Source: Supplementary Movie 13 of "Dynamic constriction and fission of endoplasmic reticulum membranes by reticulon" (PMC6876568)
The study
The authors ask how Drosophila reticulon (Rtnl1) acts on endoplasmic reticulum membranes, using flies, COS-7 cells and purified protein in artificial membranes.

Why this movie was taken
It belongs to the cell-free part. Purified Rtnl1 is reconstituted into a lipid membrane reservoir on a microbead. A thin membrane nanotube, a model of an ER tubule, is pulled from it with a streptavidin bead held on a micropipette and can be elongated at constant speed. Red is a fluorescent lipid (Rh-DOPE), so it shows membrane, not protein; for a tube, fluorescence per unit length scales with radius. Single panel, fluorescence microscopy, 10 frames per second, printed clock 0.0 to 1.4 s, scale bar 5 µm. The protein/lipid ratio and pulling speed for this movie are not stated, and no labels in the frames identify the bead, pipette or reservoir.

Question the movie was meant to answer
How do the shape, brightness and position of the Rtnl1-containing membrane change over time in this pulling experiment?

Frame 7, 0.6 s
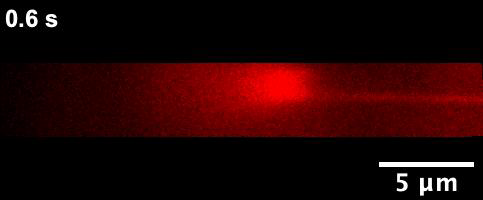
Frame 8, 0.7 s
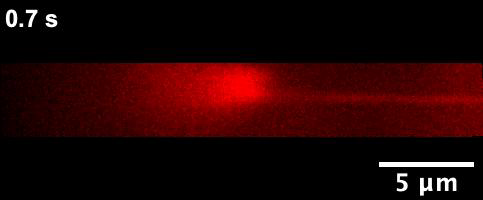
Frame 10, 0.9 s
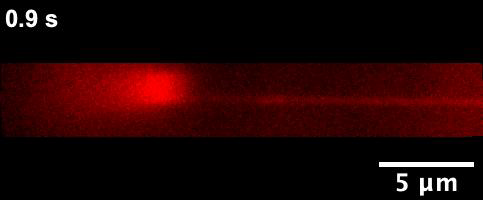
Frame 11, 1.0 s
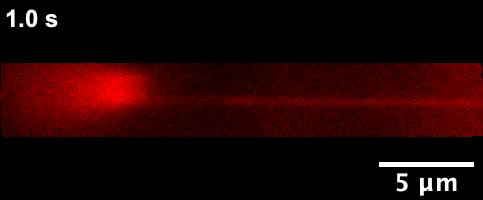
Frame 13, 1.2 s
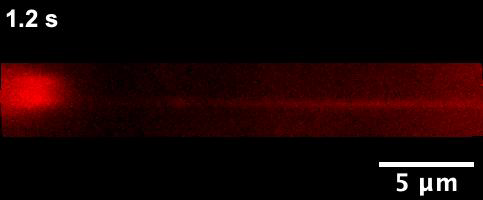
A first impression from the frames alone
A travelling bright segment follows the pulled end, but more slowly than the body. Seen: from 0.8 to 1.2 s a short segment, about 1 to 2 µm long and brighter than the neck ahead of it, moves with the body at roughly 1.4 to 2 µm per 0.1 s while the body moves about 2.1 to 2.3 µm. It falls behind and fades at 1.2 s. At 1.0 and 1.1 s it sits slightly off the line of the tube behind it. Inference: it could be a wider bulge, a lipid- or Rtnl1-rich patch, a small loop, or the wide end of a tube domain. As a natural mark on the membrane it would show that material near the pulled end moves almost as fast as the bead, so the reservoir at the far end supplies most of the new tube. The optical pattern of the moving bead is an alternative, but a fixed pattern should not lag.

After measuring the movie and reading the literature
Bright bulge lags the pulled membrane body
In one reticulon-containing membrane tube, a short bright patch followed the moving end at about three quarters of its speed over five frames, a behaviour the paper already shows, without a number, in its own figures.

Limits first: this is one tube over five frames. There are no bleach marks, no protein channel and no control movie, and the far end of the tube is off screen.

A thin tube of reticulon-containing membrane is drawn out behind a bright moving body. The reader saw a short bright segment that follows the body but falls behind. The pixels confirm it. In frames 9 to 13 the body moves at 22.0 µm/s and the segment at 16.6 µm/s, a ratio of 0.75, and the gap grows from 4.3 to 6.5 µm. The file is heavily compressed: in frames 10 to 12 the ends of the segment sit on 16-pixel block edges. Allowing 8 pixels of error in every frame still leaves a lag of 3.8 to 7.0 µm/s. Published stills of the same movie, in Fig. 5b, contain the segment, and the gap grows equally between matching panels. Two things count against the reader: there is no real sideways offset, and in frame 13 the segment is no brighter than the far tube.

What is it? The paper says bulged and constricted regions appear on these tubes during pulling and shows them in Fig. 4. A wider stretch at the border of the constricted neck is the simplest reading. A fixed optical pattern cannot lag.

The reader's inference about membrane supply is only partly supported. If the segment moves with the lipid, about three quarters of the new length forms behind it. But the reader assumed one reservoir, at the far end, as in Supplementary Fig. 3c, whereas the legend of Fig. 5b places one on the pulling pipette. I tested pure stretching. By frame 12 it predicts 0.66 to 0.80 of the starting brightness; the neck kept 0.94 and the tube behind 0.92, and body glow is negligible. That suggests membrane entering on both sides. In frame 13 both dropped to 0.53 and 0.64, which goes against it, though the tube was about to break. The motion itself fits uniform stretching as well as a constant-speed bulge, so the cause of the lag stays open.

The behaviour is already in the paper. Supplementary Fig. 4e arrows two bulges that recede from the pulled bead on a Rtnl1 tube, while bulges on a dynamin tube keep their distance. No speed ratio is given in the passages read. The nearest other paper opened reports an endophilin scaffold moving with the displaced vesicle during extension. Movie 12 is too dim to test repetition.

Verdict: real, ordinary for this preparation, and shown by the authors; only a small number from one tube is added.

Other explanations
Fixed optical pattern of the moving bead: predicts constant distance; excluded by the 2.1 µm growth and by Supp. Fig. 4e; <3%. Compression artefact: blocks do square off and quantise the segment, but it and its lag are in the separately processed Fig. 5b; <5% as whole cause. Uniform stretching of the tube (a rival to supply, not to the bulge): for it, position against body position is a straight line with residuals of at most 2.1 px, giving a fixed point about 3 µm beyond the right edge, and in Supp. Fig. 4e the two bulges recede by similar factors, about 1.8 and 1.55 by eye; against it, brightness in frames 9-12 does not fall enough, though frame 13 does. A constant-speed bulge fits the same line, so motion cannot separate them; about 30% as the main cause of the lag. Travelling shape front (a radius step moving through the lipid): possible, about 15%, needs bleach marks. Lipid-rich or protein-rich patch: Rh-DOPE alone cannot tell. Small loop: no sideways offset supports it.

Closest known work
PMC6876568 (source, opened): Supp. Fig. 4e shows the same behaviour, bulges lagging the pulled bead on a Rtnl1 tube; what is left as new is only a speed ratio and a brightness test for one tube. PMC5576516 (opened in passages): nearest other paper; on endophilin tubes the scaffold moves with the displaced vesicle away from the fixed bead, and friction opposes relative motion of scaffold and membrane; differs in being a peripheral scaffold seen by protein fluorescence. PMC9303997 (opened in passages): ESCRT-III scaffolded tubes cut on extension; no moving bulge in the passages read. PMC7018976 (not opened; abstract opening in search): theory of bead-like nanotubes from local membrane heterogeneity; no pulling flow. PMC12778047 (not opened; abstract opening in search): friction-driven scission and membrane flow.

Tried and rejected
Sideways offset: none beyond residuals elsewhere. Other marks on the tube for a velocity profile: peaks not consistent between frames. Gaussian fits in frames 7, 8 and 12 poorly constrained; half-maximum used, and a hand-rounded centre (205 px) for frame 12 in the fitted set. Movie 12 kymograph: shows the body and the retreating cut end, no resolvable lagging patch. Body glow as the source of neck brightness: rejected by the no-tube control. Pure stretch by brightness: disfavoured in frames 9-12, not in frame 13. A word search for 'bulge' in PMC5576516 gave no match.

